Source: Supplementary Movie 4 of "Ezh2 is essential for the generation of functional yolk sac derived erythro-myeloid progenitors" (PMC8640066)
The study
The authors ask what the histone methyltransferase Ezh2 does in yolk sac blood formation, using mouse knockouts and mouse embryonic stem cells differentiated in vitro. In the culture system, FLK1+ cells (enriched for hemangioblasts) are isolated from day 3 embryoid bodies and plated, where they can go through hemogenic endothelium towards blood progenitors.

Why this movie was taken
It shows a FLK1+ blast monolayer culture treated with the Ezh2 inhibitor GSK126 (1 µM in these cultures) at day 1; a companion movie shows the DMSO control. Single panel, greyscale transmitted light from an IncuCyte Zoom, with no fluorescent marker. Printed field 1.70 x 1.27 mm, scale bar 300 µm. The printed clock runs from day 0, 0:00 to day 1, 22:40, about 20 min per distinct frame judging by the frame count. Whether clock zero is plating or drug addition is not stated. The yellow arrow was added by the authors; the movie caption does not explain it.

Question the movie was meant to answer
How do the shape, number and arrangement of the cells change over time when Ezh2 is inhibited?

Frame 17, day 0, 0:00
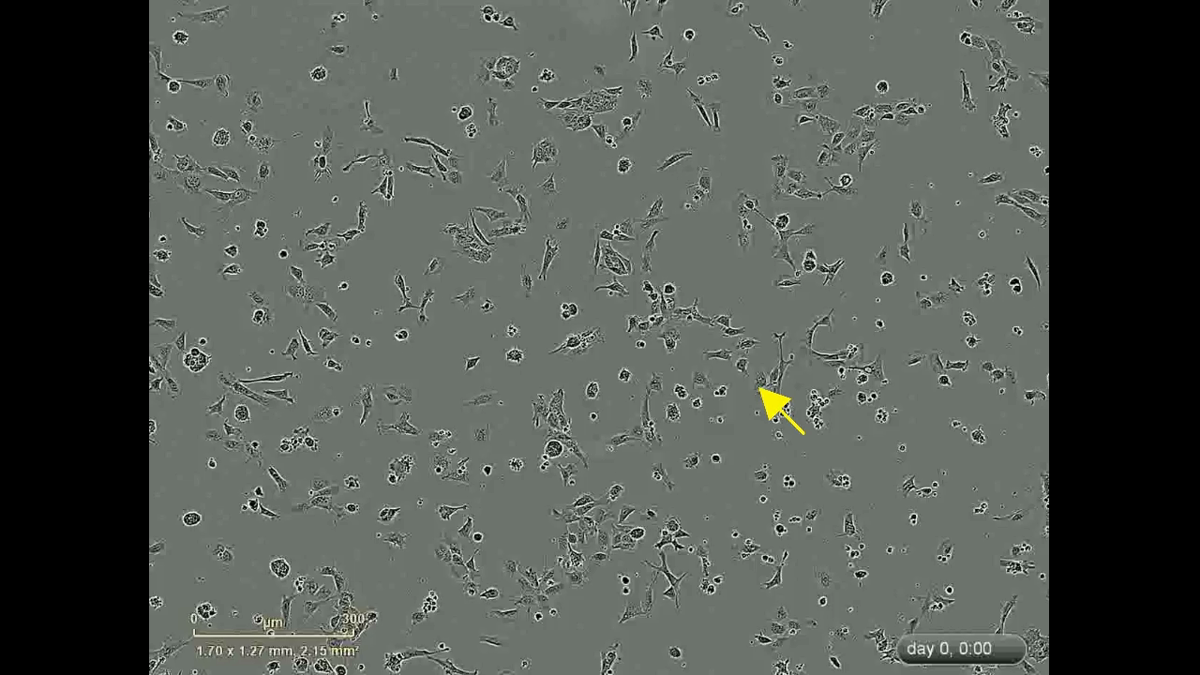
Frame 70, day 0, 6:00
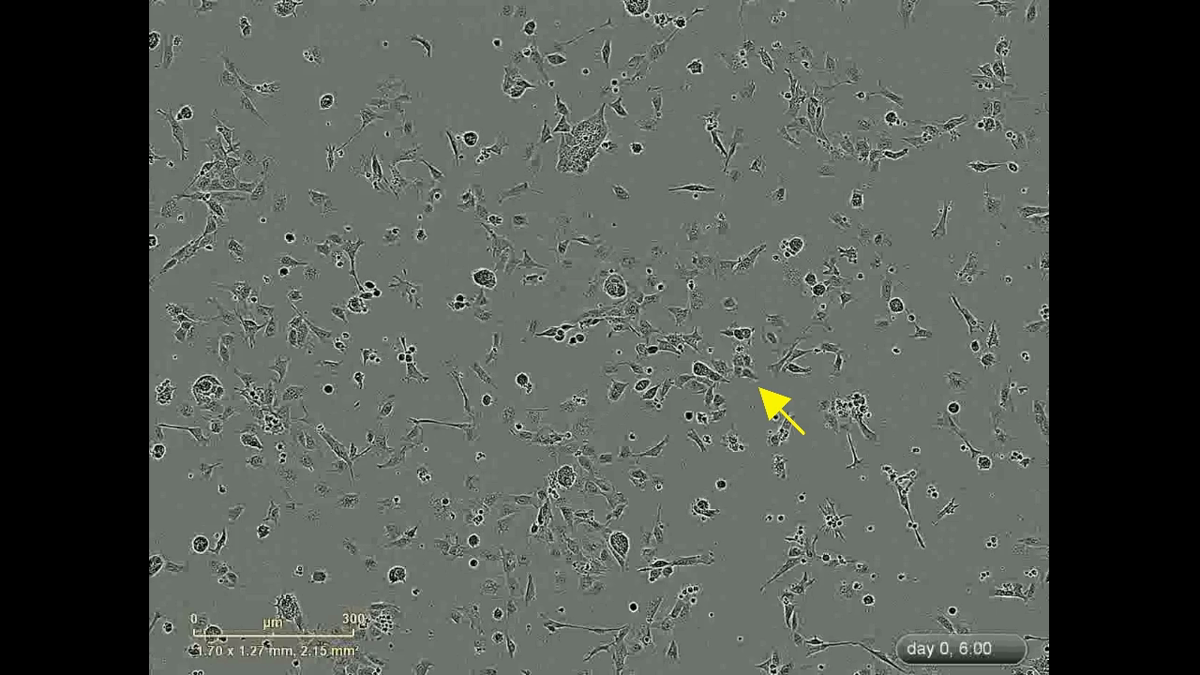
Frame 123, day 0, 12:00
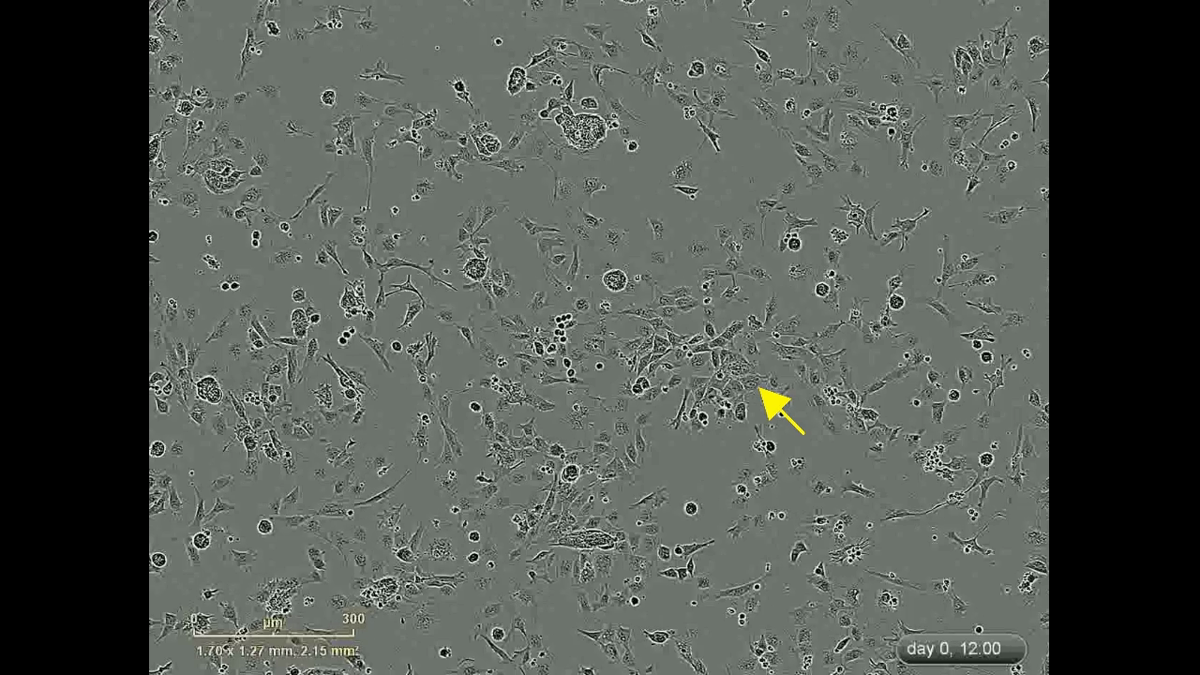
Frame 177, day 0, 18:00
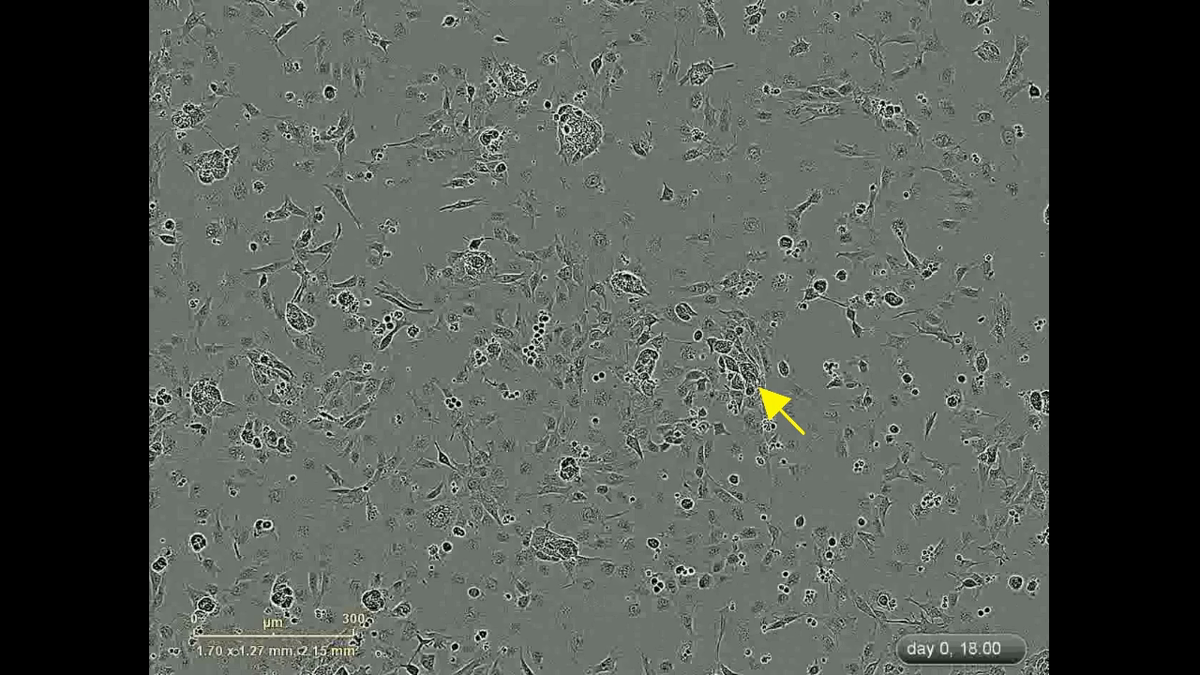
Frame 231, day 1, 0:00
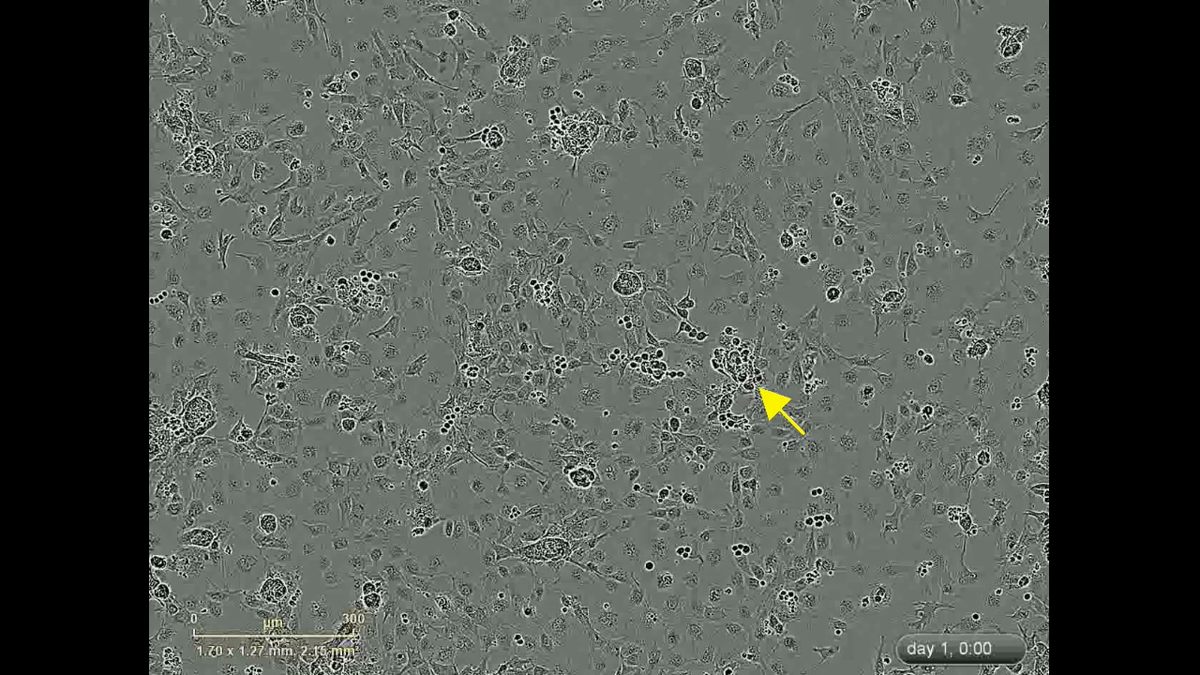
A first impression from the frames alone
How a cluster assembled seems to go with whether and when it makes round cells. The arrowed cluster forms from flat crawling cells that gather and condense, and its rim rounds about 21:40-22:20. The lower aggregate looks like the same compact ball from the first frame. It stays mostly closed for more than a day, loosens into a grape-like group around day 1, 11:40, and has cells lying apart by about 20:20-20:40. The sphere that closes by about 2:20-3:00 never clearly produces round cells. Established work says hemogenic endothelium arises from adherent clusters. My inference is that an adherent, spread phase may be needed for timely transition, and that aggregates which ball up early are delayed or diverted. There is only one example of each type, so this is a hypothesis from three objects.

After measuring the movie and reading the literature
Too few cell clumps to link shape and timing
The three clumps behave much as described, and small clumps that start as closed balls tend to make round blood-like cells late or not at all, but a compact attached clump in the untreated movie makes them earliest, so the cause remains untested.

No cause can be tested here: there is no marker, no change of substrate and one field per arm. What can be checked is what each clump does and whether the pattern survives more objects.

Mouse FLK1+ cells in culture gather into hemogenic cores from which round blood-like cells bud. The reader compared three aggregates under an Ezh2 inhibitor and proposed that those which ball up early are late, or fail, to make round cells.

The description mostly holds. The arrowed cluster gathers from flat cells, closes into a smooth body and rounds at its rim at about 22 h. The lower ball is one continuous object that stays closed for over a day and then becomes grape-like. The upper sphere stays closed; late round cells beside it come from the spreading arrowed cluster. However, the arrowed cluster itself has a closed phase, and the sphere was already an ovoid body at clock zero.

More objects give mixed evidence. Against the idea, the DMSO control's arrowed core (one of one) was compact from the start yet held its round-cell count above threshold from 13.7 h, against 26.3 h for the treated core that assembled in view. That control core was attached, so it argues against 'early compaction delays' but not against a need for adhesion; drug and well also differ. A closed treated colony carried round cells at its rim. For the idea, of six compact bodies counted only two clearly exceeded random background, both from 29 h, and none of the 12 densest round-cell sites at 26-32 h clearly traced to a small closed ball. A control ball that I first read as an early producer did not exceed background. Of nine early balls viewed over time, three stayed closed to the end and the others opened, flattened, spread or became untrackable, in both movies.

I judge differences in cell composition and size the likelier account, at about 70%, because they explain closed balls in both conditions and varied timing without requiring assembly history to act. This is inference; size is fully confounded with shape.

The source paper shows these fields in Fig. 3d and describes cores and budding round cells as normal; Supplementary Fig. 7c gives the drug schedule. It does not compare aggregate histories. The nearest opened paper shows cores persisting when RUNX1 acts without CBFb. What remains is a weak, small-sample association, worth a marker experiment but not a conclusion.

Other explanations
1. An adherent, spread phase is causally needed and early balling delays or diverts (the reader). For: 0 of 12 hotspots clearly from small closed balls; A and B late. Against: control core compact from the start is earliest; the closed top-left treated colony has round cells at its rim. No manipulation. About 12%.

2. Size or cell number sets timing. The lower ball starts about 32 µm across and the cores are larger. Fully confounded with assembly mode; not tested. About 25%, overlapping the composition account.

3. Round cells at the lower ball were recruited. Round cells do drift nearby from frame 254, but the ball's own outline bulges and breaks. About 20% as the main source.

4. GSK126 causes late or closed balls. Closed balls are also present in DMSO. The 12.7 h onset gap is one selected cluster per arm with different starting states. Not testable here.

5. Imaging artefact: the stage jump and jitter are real but do not create the objects.

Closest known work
Nearest: PMC5868988 (keyword passages opened). Mouse ES EHT cultures in which HE core-like structures persist at day 5 when RUNX1 is induced without CBFb. Same: some cores persist without completing EHT. Differs: genetic cause, not assembly history.

PMC7648599 (keyword passages opened): human blast colonies form a core containing hemogenic endothelium that makes blood; without RUNX1, reduced numbers of core structures replace mixed colonies. Same: core precedes blood. Differs: human, methylcellulose, no timing by assembly.

PMC8640066 (source, opened): same fields, no such comparison.

PMC4571086 and PMC6916194 (keyword passages): nothing relevant in the passages returned. PMC2661201 was unavailable. Left as new: only a weak association in two fields between starting as a small closed ball and late or absent round cells. Searches showed no direct test in titles and openings; absence is not proven.

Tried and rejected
A ring-template detector failed its visual check in dense clusters and is not used. A second detector (dark minimum plus bright ring) passed overlay but undercounts packed cells, so it gives onset, not totals. Control ball l was first taken as an early producer; its count is below the random 95th percentile, so that argument is withdrawn. Backtracking 12 hotspots used drift only, not cell tracking, so small sites are ambiguous: several arise from groups or single cells already round early on and have no visible parent core. A statistical fate census was abandoned because tracks become unreliable after about 24 h (minimum match scores 0.12-0.34). Treated-versus-control delay was rejected as a finding: one selected cluster per arm. Runx1/CD41 reporters, replicate wells and substrate changes are needed and unavailable.

